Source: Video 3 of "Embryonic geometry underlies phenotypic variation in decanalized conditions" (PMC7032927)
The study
The authors ask what makes individual embryos differ in head-to-tail (anterior-posterior, AP) patterning when the patterning system is disturbed by mutation. They change the maternal dose of bicoid (bcd), a gene giving AP positional information, and also examine embryos of different shape and length.

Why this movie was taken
It is part of the description of bcd knockout embryos (bcdKO, no functional Bcd protein). Four living bcdKO embryos are shown in a 2 x 2 layout, from the onset of gastrulation to the end of dorsal closure. Red is H2Av::mCh (histone, nuclei); green is en>mCD8::GFP, a membrane GFP reporting engrailed (En) expression; En marks the posterior boundary of each body segment. Labels seen in the last frame give AP lengths: 480 µm (top left), 506 µm (top right), 514 µm (bottom left), 542 µm (bottom right). Dots mark En stripes. No clock or scale bar is visible in the first and last frames; the frame interval is not stated.

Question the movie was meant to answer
What pattern of En expression forms in each bcdKO embryo, and how does it compare between embryos of different length?

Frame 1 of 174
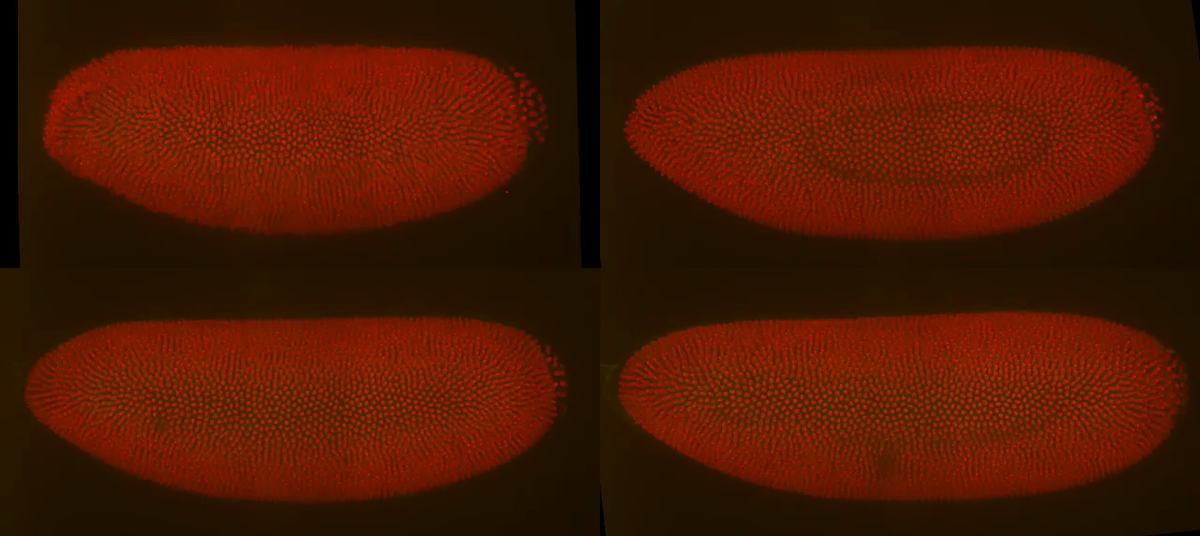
These are four *Drosophila* embryos at the end of the cellular blastoderm stage, each a single sheet of cells around yolk, poised to gastrulate. Histone H2Av marks densely packed nuclei. Those facing us appear as dots and those on the curved flanks as streaks, as expected for elongated nuclei seen end-on and obliquely. Pole cells, the future germline, cluster at the posterior tip, opposite the more pointed anterior.

Normally, maternal *bcd* mRNA at the anterior produces a Bcd protein gradient that, together with the posterior (Nanos) and terminal (Torso) systems, positions gap gene expression. Gap genes then position pair-rule genes, which set the En stripes. These embryos lack functional Bcd. In other work, such embryos lose head and thorax and form posterior terminal structures anteriorly. The test is how many En stripes the remaining inputs produce, where they form, and whether that outcome varies with embryo length, here 480 to 542 µm.

The nuclei look alike along the axis, with no clear cephalic or ventral furrow in view. The oval shading in the 506 µm embryo is probably optical, since no tissue fold follows it. No En reporter stripes are visible, only diffuse background. Earlier patterning is probably under way, but these markers cannot show it, and mCD8::GFP must accumulate after *en* turns on.

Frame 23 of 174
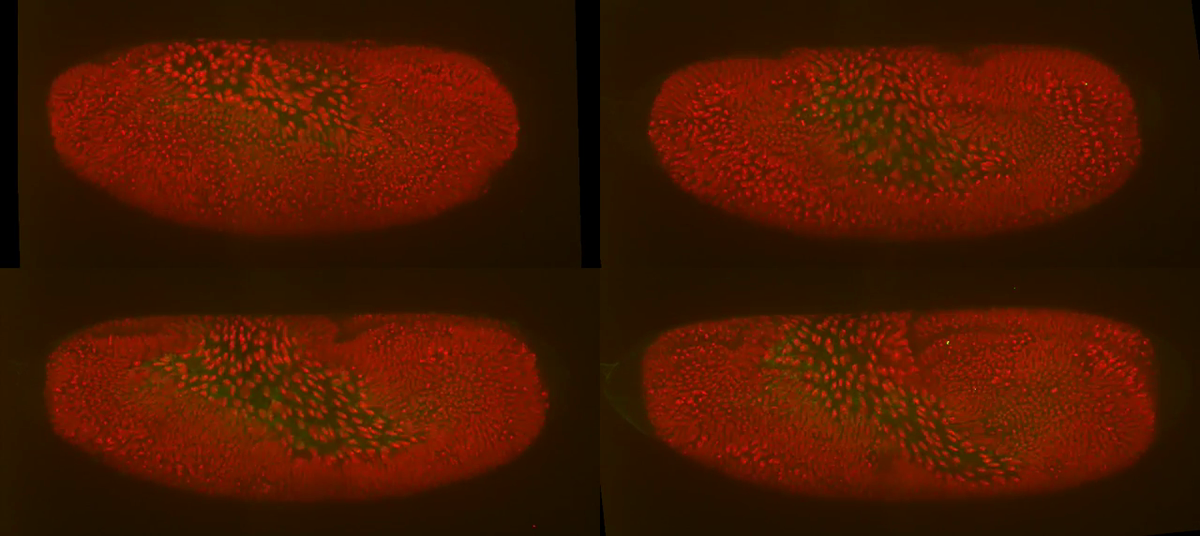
All four embryos have gastrulated and are extending their germ bands. Each folded inward dorsally near both ends. The posterior pocket, forming the posterior midgut, carried the pole cells. The anterior pocket, without an obvious pole-cell cluster, is probably its ectopic counterpart: without Bcd, Torso activity at the head end specifies posterior-type terminal fate.

Transverse folds formed between the pockets, with no clear cephalic furrow. The posterior pocket then moved forward dorsally, probably driven by cell intercalation in the germ band, while the anterior pocket moved less. Between them, cells with large, widely spaced nuclei form an oblique band, probably amnioserosa flattening into a squamous sheet. Clusters of bright, compact nuclei toward the ends suggest postblastoderm mitoses.

Gastrulation began first in the 480 µm embryo and last in the 506 µm one, so timing does not follow length and may reflect recording start. En stripes are still not distinguishable; the diffuse signal under the thin sheet is probably yolk autofluorescence.

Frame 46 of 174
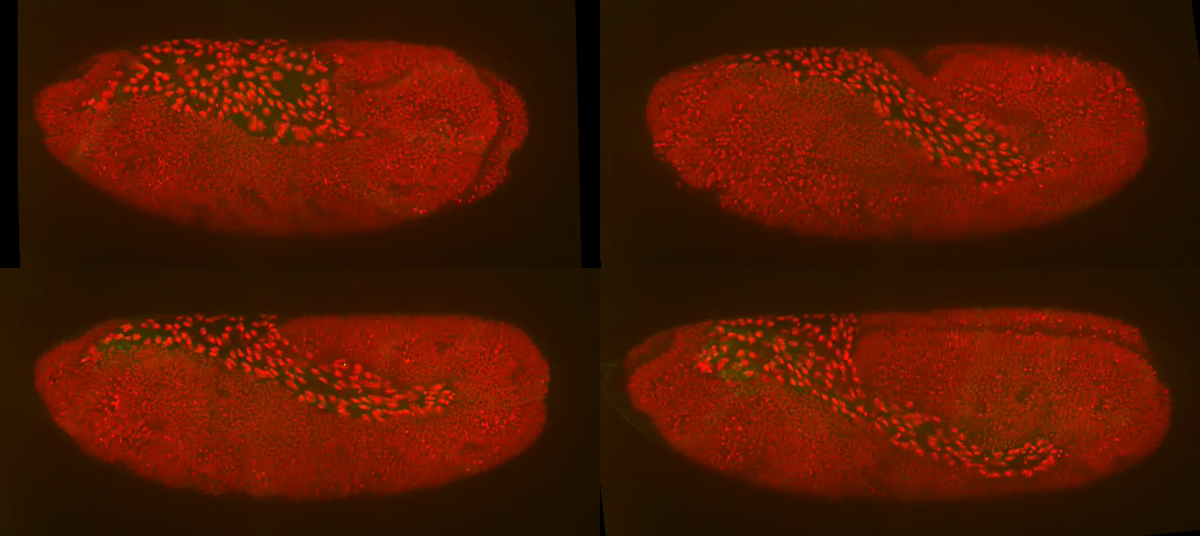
Germ-band extension is finishing in all four embryos, and the amnioserosa is being remodelled with it. Most of the movement came in the first half of the interval, the 506 µm embryo narrowing latest, and little moved afterward. As the germ band occupied the dorsal side and flank, the amnioserosa thinned into an oblique ribbon in the three longer embryos. In the 480 µm embryo it still forms a broad dorsal patch, perhaps because this embryo is seen more dorsally. Its nuclei remain large and sparse, consistent with non-dividing, flattened cells.

The ectoderm now carries finer, denser nuclei, with shifting clusters of bright ones, suggesting further local mitoses. Dark ectodermal patches in the 480 µm embryo could be dividing groups or early pits. The groove along the dorsal side of the 542 µm embryo is probably the germ band's ventral midline, carried around the posterior end.

The En reporter now appears as faint bands, from about frame 38 at 480 µm and frame 44 at 514 and 542, but not yet at 506. One band lies near the head end and two or three lie in the folded posterior germ band, with little between. So both extension and the first segmental readout proceed without Bcd, fitting AP input from the remaining maternal systems, and *en* becomes detectable near both ends first.

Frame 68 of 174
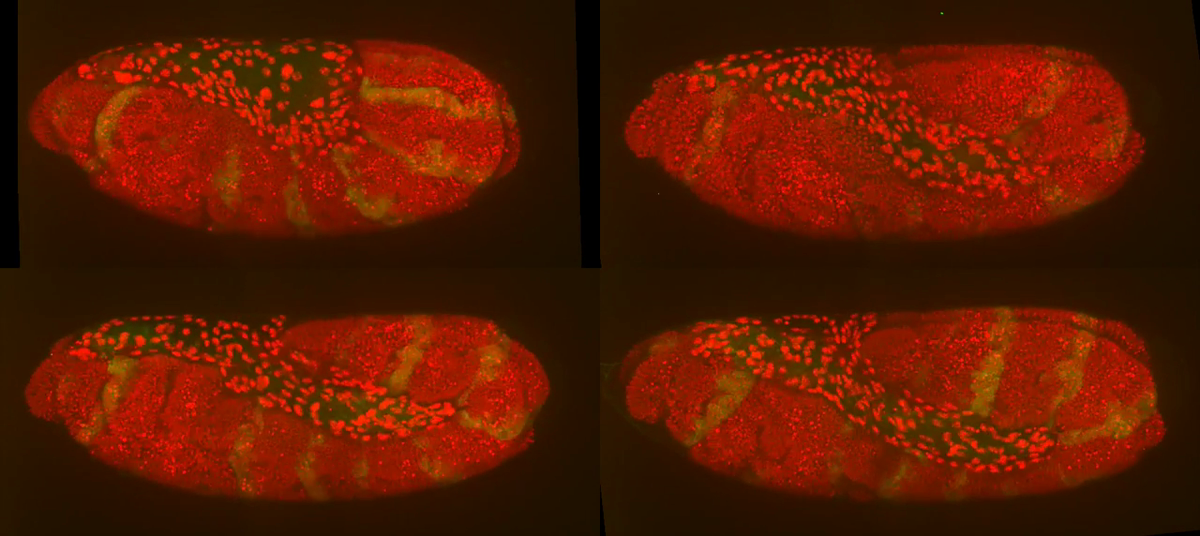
Ectodermal cells in all four embryos now express *en* in transverse bands, so bcdKO embryos still build a segmental prepattern. In the 480 µm embryo, the anterior stripe and the three posterior ones, already faint, brighten together, and the middle stripes fill in between them from about frame 54. The 514 and 542 µm embryos follow the same order: both ends first, middle last. The 506 µm embryo starts near frame 50 and is still faint. In every embryo the first bands appear roughly 36 to 39 frames after its own gastrulation began, so the few stripes at 506 µm reflect a later start rather than missing segments, and counts there are premature.

The spacing is uneven. An isolated anterior stripe sits far from the next ones, with a wide En-poor stretch between, most clearly in the 480 and 514 µm embryos. That stripe may belong to the ectopic posterior-type region, but En alone cannot show identity. Stripes beyond the amnioserosa lie in the posterior germ band, still folded dorsally, so they fan around its bend.

Furrows and small dark pits now break up the ectoderm, probably early segmental grooves and tracheal pits. Amnioserosa nuclei enlarge, but the germ band has not clearly retracted.

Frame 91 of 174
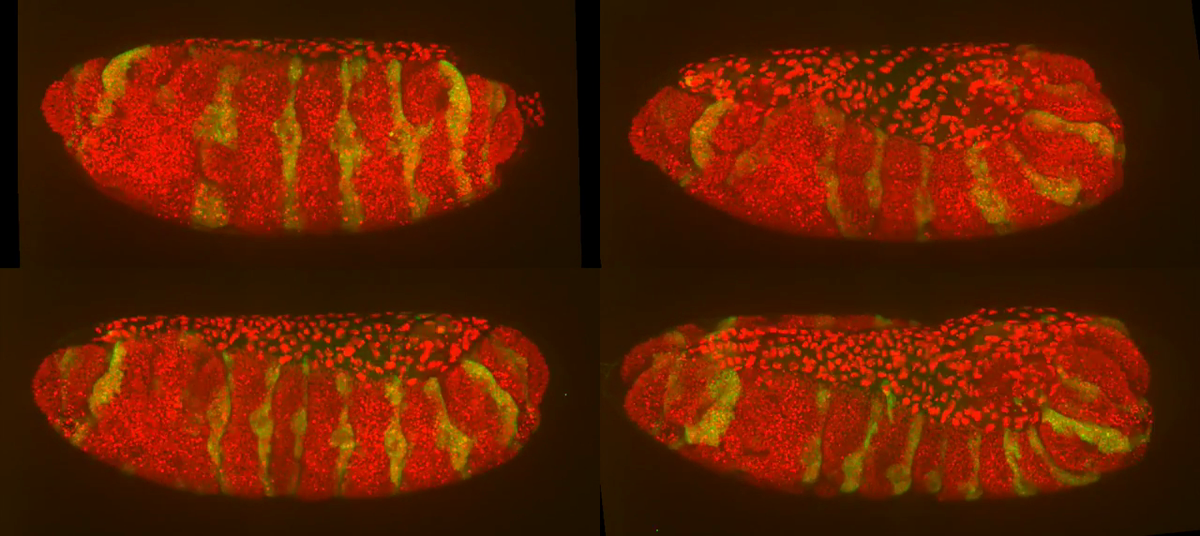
The germ bands are now retracting, so posterior segments swing off the dorsal side and around the end, and their fanned En stripes become nearly parallel. The amnioserosa spreads from an oblique ribbon into a dorsal sheet. In other work it helps pull the germ band back while segment cells change shape. The 480 µm embryo retracts first and the 514 µm one nearly finishes. The 506 and 542 µm embryos remain partly folded, so pace still does not follow length.

The reporter strengthens, and the remaining trunk stripes at 506 µm become clear, supporting a delay. A wide En-poor region still separates the anterior stripe from the trunk, though a small lateral En patch lies in it at 480 µm and a fainter second stripe forms beside the anterior one at 506. In the retracted 480 and 514 µm embryos the bright anterior stripe, with a fainter one toward the tip, mirrors the bright stripe and fainter outer one near the tail.

The 480 µm embryo shows fewer, wider-spaced trunk stripes than the 542 µm one, but counts are provisional until retraction ends. Its first trunk stripe is split into lateral and ventral blocks, perhaps through imprecise pair-rule input. A later one branches on the flank; that branch was already there when the stripe was young.

A small cluster of nuclei slides around the outside of its retracting tail, probably uninternalised pole cells.

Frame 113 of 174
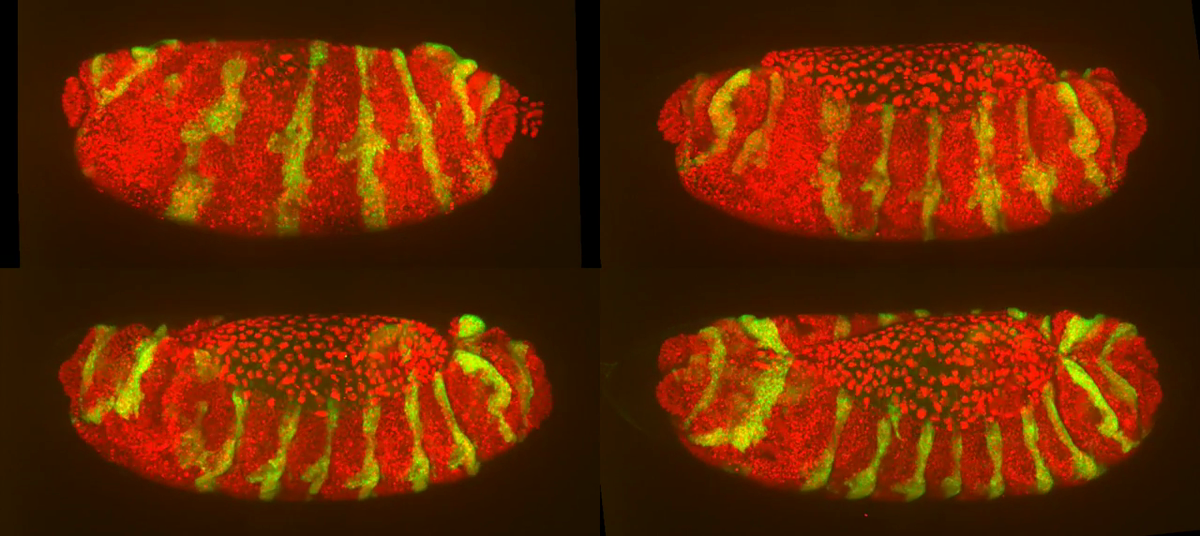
Germ-band retraction finishes in the two lagging embryos, 506 and 542 µm, so all four segment series can be compared along straightened trunks. Early in the interval their posterior stripes finish swinging around the end; afterward the amnioserosa settles into a dorsal sheet, tapering toward both ends in the 542 µm embryo. That geometry sets up dorsal closure, but no zippering is evident.

The En reporter keeps brightening. Behind the En-poor stretch I count roughly five visible stripes at 480 µm, six at 506, and seven to eight at 514 and 542. This hints that longer embryos fit more segments, though different views make counts approximate. The front of the trunk stays irregular: at 480 µm a thin chain of En cells now bridges the two blocks of the first stripe, and at 506 the first two stripes join in a loop near the ventral edge. Small forward-pointing clusters, by contrast, recur at similar lateral levels on successive stripes, which suggests a repeated structure rather than errors.

All four embryos have a fainter En stripe beyond the bright anterior one, and rounded En-free caps bulge from both tips. At 542 µm, stripes converge on both amnioserosa ends. These mirror-like features support ectopic posterior-type organisation.

The 514 µm embryo rolls, so its bright dorsal knob is probably the far flank's part of the posterior En domain coming into view. At 480 µm the amnioserosa, already a thin dorsal strip, passes out of sight.

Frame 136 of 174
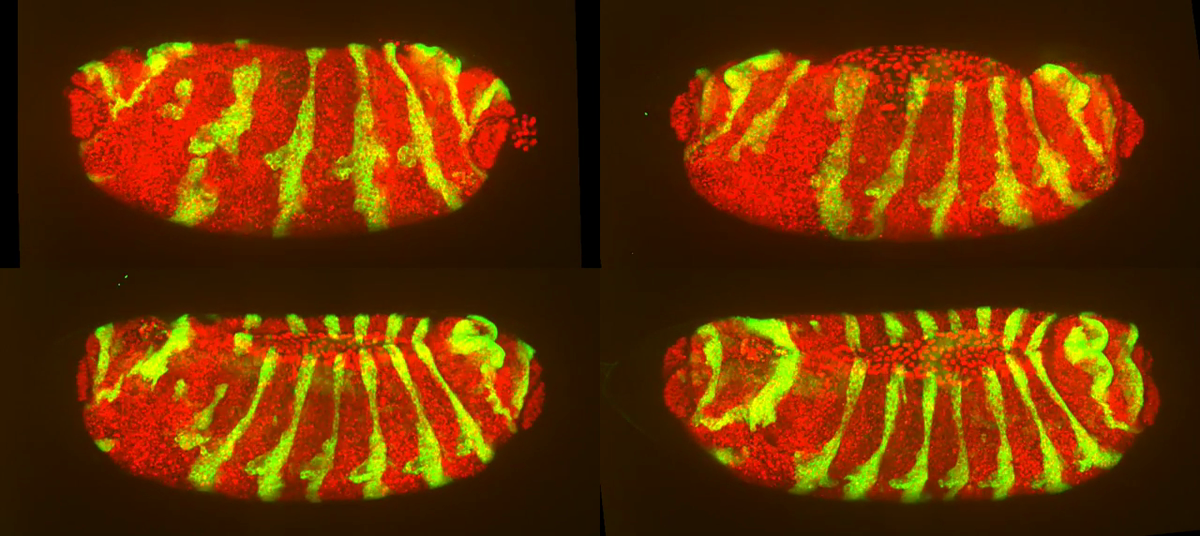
Dorsal closure is now under way in the three embryos whose amnioserosa is visible, even though their segment patterns differ. The 514 µm embryo leads, its amnioserosa narrowing to a slit with crowded nuclei; 542 follows and 506 still bulges dorsally. As the exposed sheet shrinks, lateral ectoderm advances. In other work, amnioserosa contraction, an epidermal actin cable and zippering at the corners drive this. The tapered ends fit zippering, but actin is not marked.

Closure brings far-flank stripes into view at 514 and 542 µm, roughly opposite their near-flank partners, so trunk segment registration looks similar on both sides.

En domains brighten and sharpen rather than gaining clear new trunk stripes. At 480 µm the bridge across the first stripe fills further, leaving an uneven but nearly continuous band, while the lateral clusters round up. At 514 µm, isolated En patches lie ahead of the first trunk stripe. So the front of the trunk stays the least regular part.

The bright posterior domain at 514 µm curls into a ridge like one at 542, probably a developing posterior spiracle. In other work, En cells come to ring the spiracle opening as the stigmatophore forms (PMC10504328), and embryos with Bcd show a similar ring at the tail. The En-free caps still bulge from both tips in all four embryos.

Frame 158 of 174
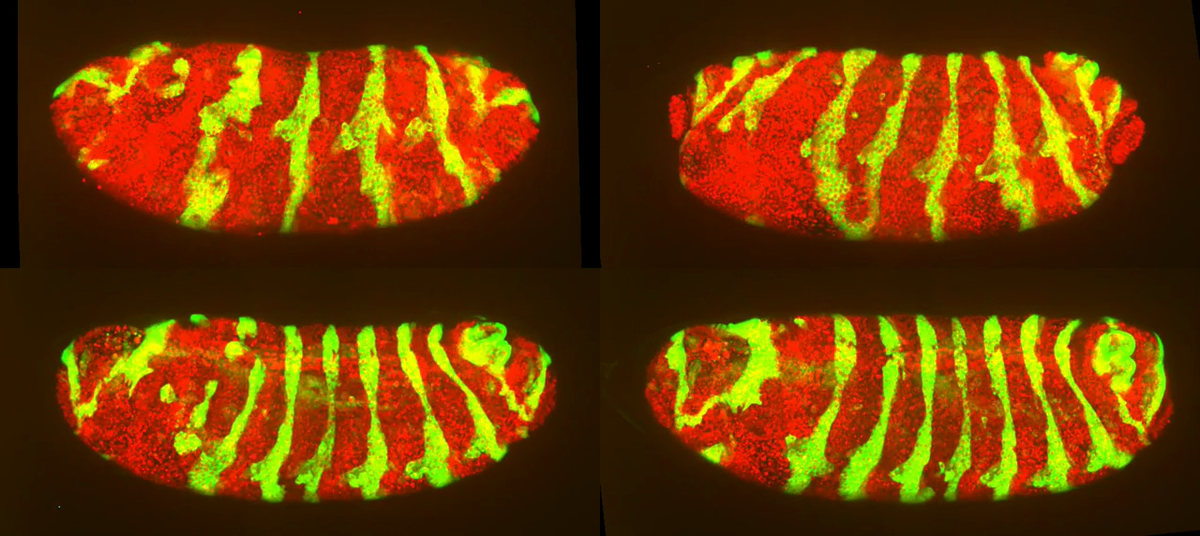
The three embryos with visible amnioserosa complete dorsal closure, joining the two flanks into one continuous epidermis. The bulge at 506 µm disappears first from view, then the slits at 514 and 542 µm close from their corners, fitting the zippering inferred earlier. At 514 and 542 µm, opposing stripes meet along the dorsal seam and mostly align, so AP registration matches across the midline; the first trunk stripe at 514 stops short of it. In other work, filopodia help matching segments pair; they are not resolved here.

As closure ends, the ends of the 480, 514 and 542 µm embryos push outward and their caps flatten into the body outline. The cells outside the 480 µm tail disappear from view as it advances, their fate unclear. The caps still bulge at 506.

The clusters of large, round En-positive cells stand out along successive stripes, and one at 480 µm now lies apart from its stripe. Similar clusters form on the trunk stripes of embryos that have Bcd, so they are not a sign of failed patterning. Their lateral, segmental position would fit oenocytes, which form in abdominal segments under Abd-A control (PMC5536354), but En alone cannot identify them.

Fewer, wider trunk segments at 480 µm persist, so closure joins the early pattern without correcting it.

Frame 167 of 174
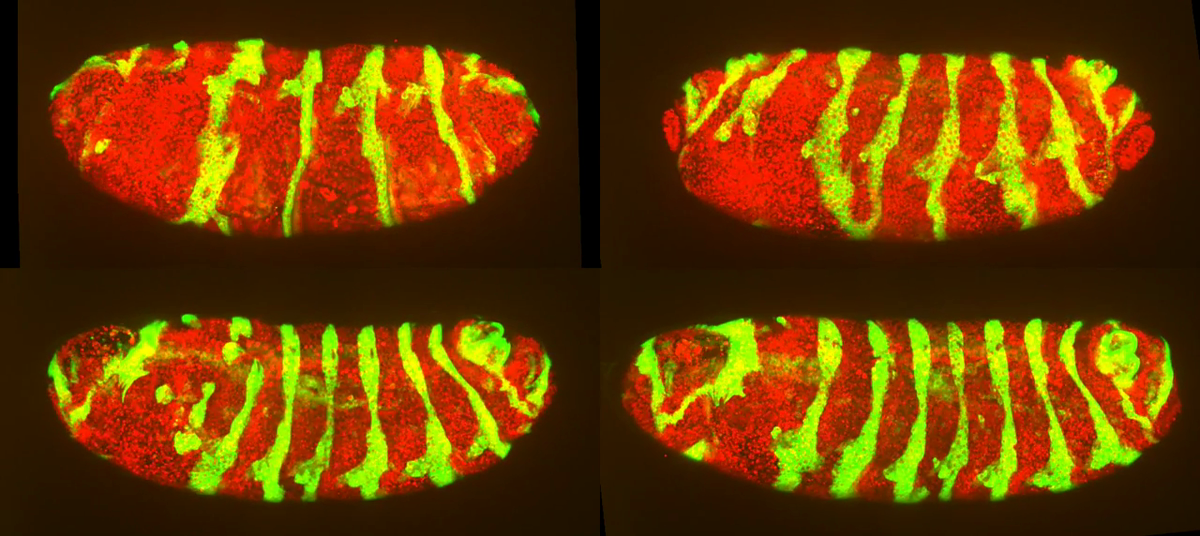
With dorsal closure complete, the epidermis now behaves as one closed sheet, and its En domains deform or move without changing number. The 542 µm embryo lengthens steadily, by about 6%. Its head end pushes forward and its tail slightly back, and its trunk stripes spread without splitting. It regains about the length it had as a blastoderm, so it is probably filling the eggshell again under internal pressure. The 506 and 514 µm embryos lengthen less, about 3% and 2%, and the 480 µm embryo not at all.

The 480 µm embryo rolls about its long axis: the lateral En clusters travel together toward its dorsal edge along with the rest of the flank, so this is whole-body movement rather than cell migration. The roll brings more ventral tissue into view, where the broad first trunk stripe is forked. It is irregular rather than interrupted.

At 506 µm, the loop between the first two trunk stripes persists around En-negative cells, suggesting a local segment-boundary error beside the En-poor region. Its En-free caps still bulge from both tips, although the other embryos have drawn theirs into the outline. Trunk stripe number still differs between embryos, so it was fixed much earlier.

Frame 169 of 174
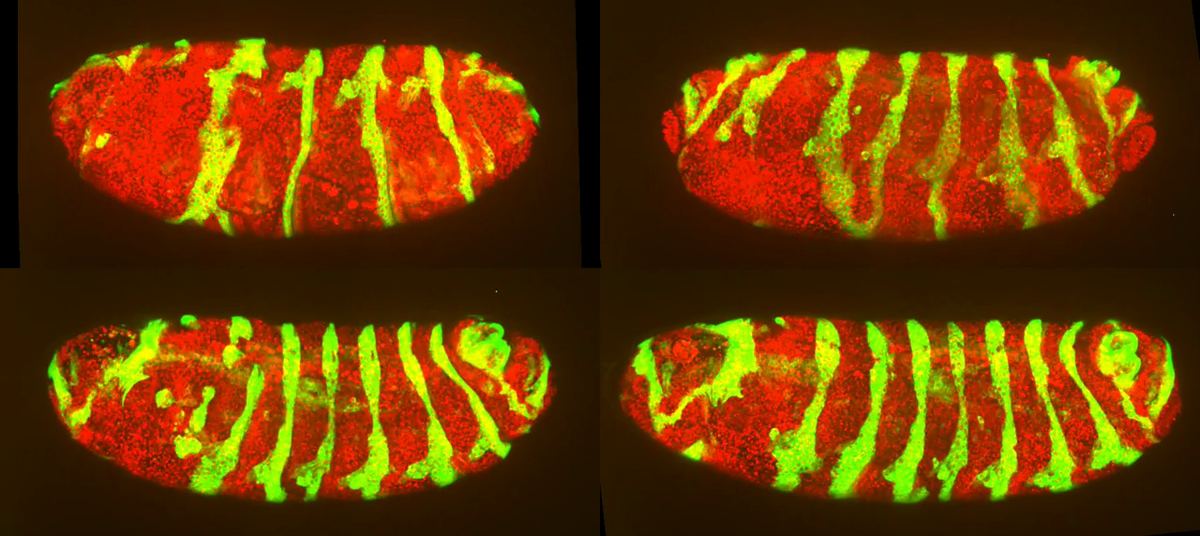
The segment pattern holds steady in all four embryos: no En domain appears, splits or fuses. Trunk stripe number, the En-poor anterior stretch and the loop joining the first two trunk stripes at 506 µm all persist, as expected if compartment identity is now stably maintained in these epidermal cells. The 542 µm embryo's head advances barely, if at all.

The one abrupt change is at 506 µm, where En stripes suddenly fade along the mid and lower flank, by about a fifth on average, but stay bright near the dorsal edge. I do not read this as cells switching off *en*: membrane GFP should not vanish in one frame, and H2Av weakens over the same flank by about 14%. The flank has probably slipped partly out of the imaged depth, or its light was briefly lost. H2Av is steady in the other three embryos at this moment, so the cause is confined to this embryo. A body-wall twitch could do this, since muscles begin contracting around this stage in wild type, but its outline and stripes do not shift.

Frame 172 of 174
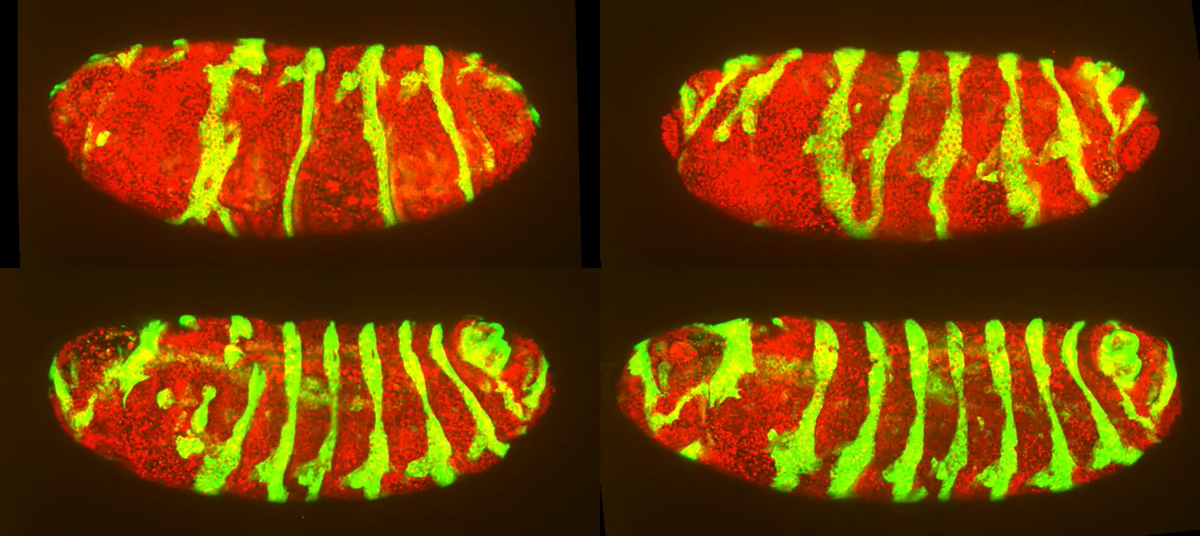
The segment pattern is stable, and the only notable change is the return of the En bands on the 506 µm embryo's mid-flank. They reappear within a single frame with the same outlines, cell mosaic and lateral clusters, and H2Av recovers alongside them. Cells could not rebuild membrane GFP and histone signal that fast, so the *en*-expressing cells were there throughout. This strengthens the imaging reading of the fade. The body outline did not change and no twitching is seen, so a muscle contraction now looks less likely.

The loop joining the first two trunk stripes at 506 µm persists. Excluding the head-end stripes and tail structures, I count about four clear trunk stripes at 480 µm, five at 506, six at 514 and seven at 542. This refines my earlier, more inclusive counts. It suggests that, without Bcd, the remaining maternal inputs fit more segments into longer embryos, though four embryos in differing views only hint at that relation.

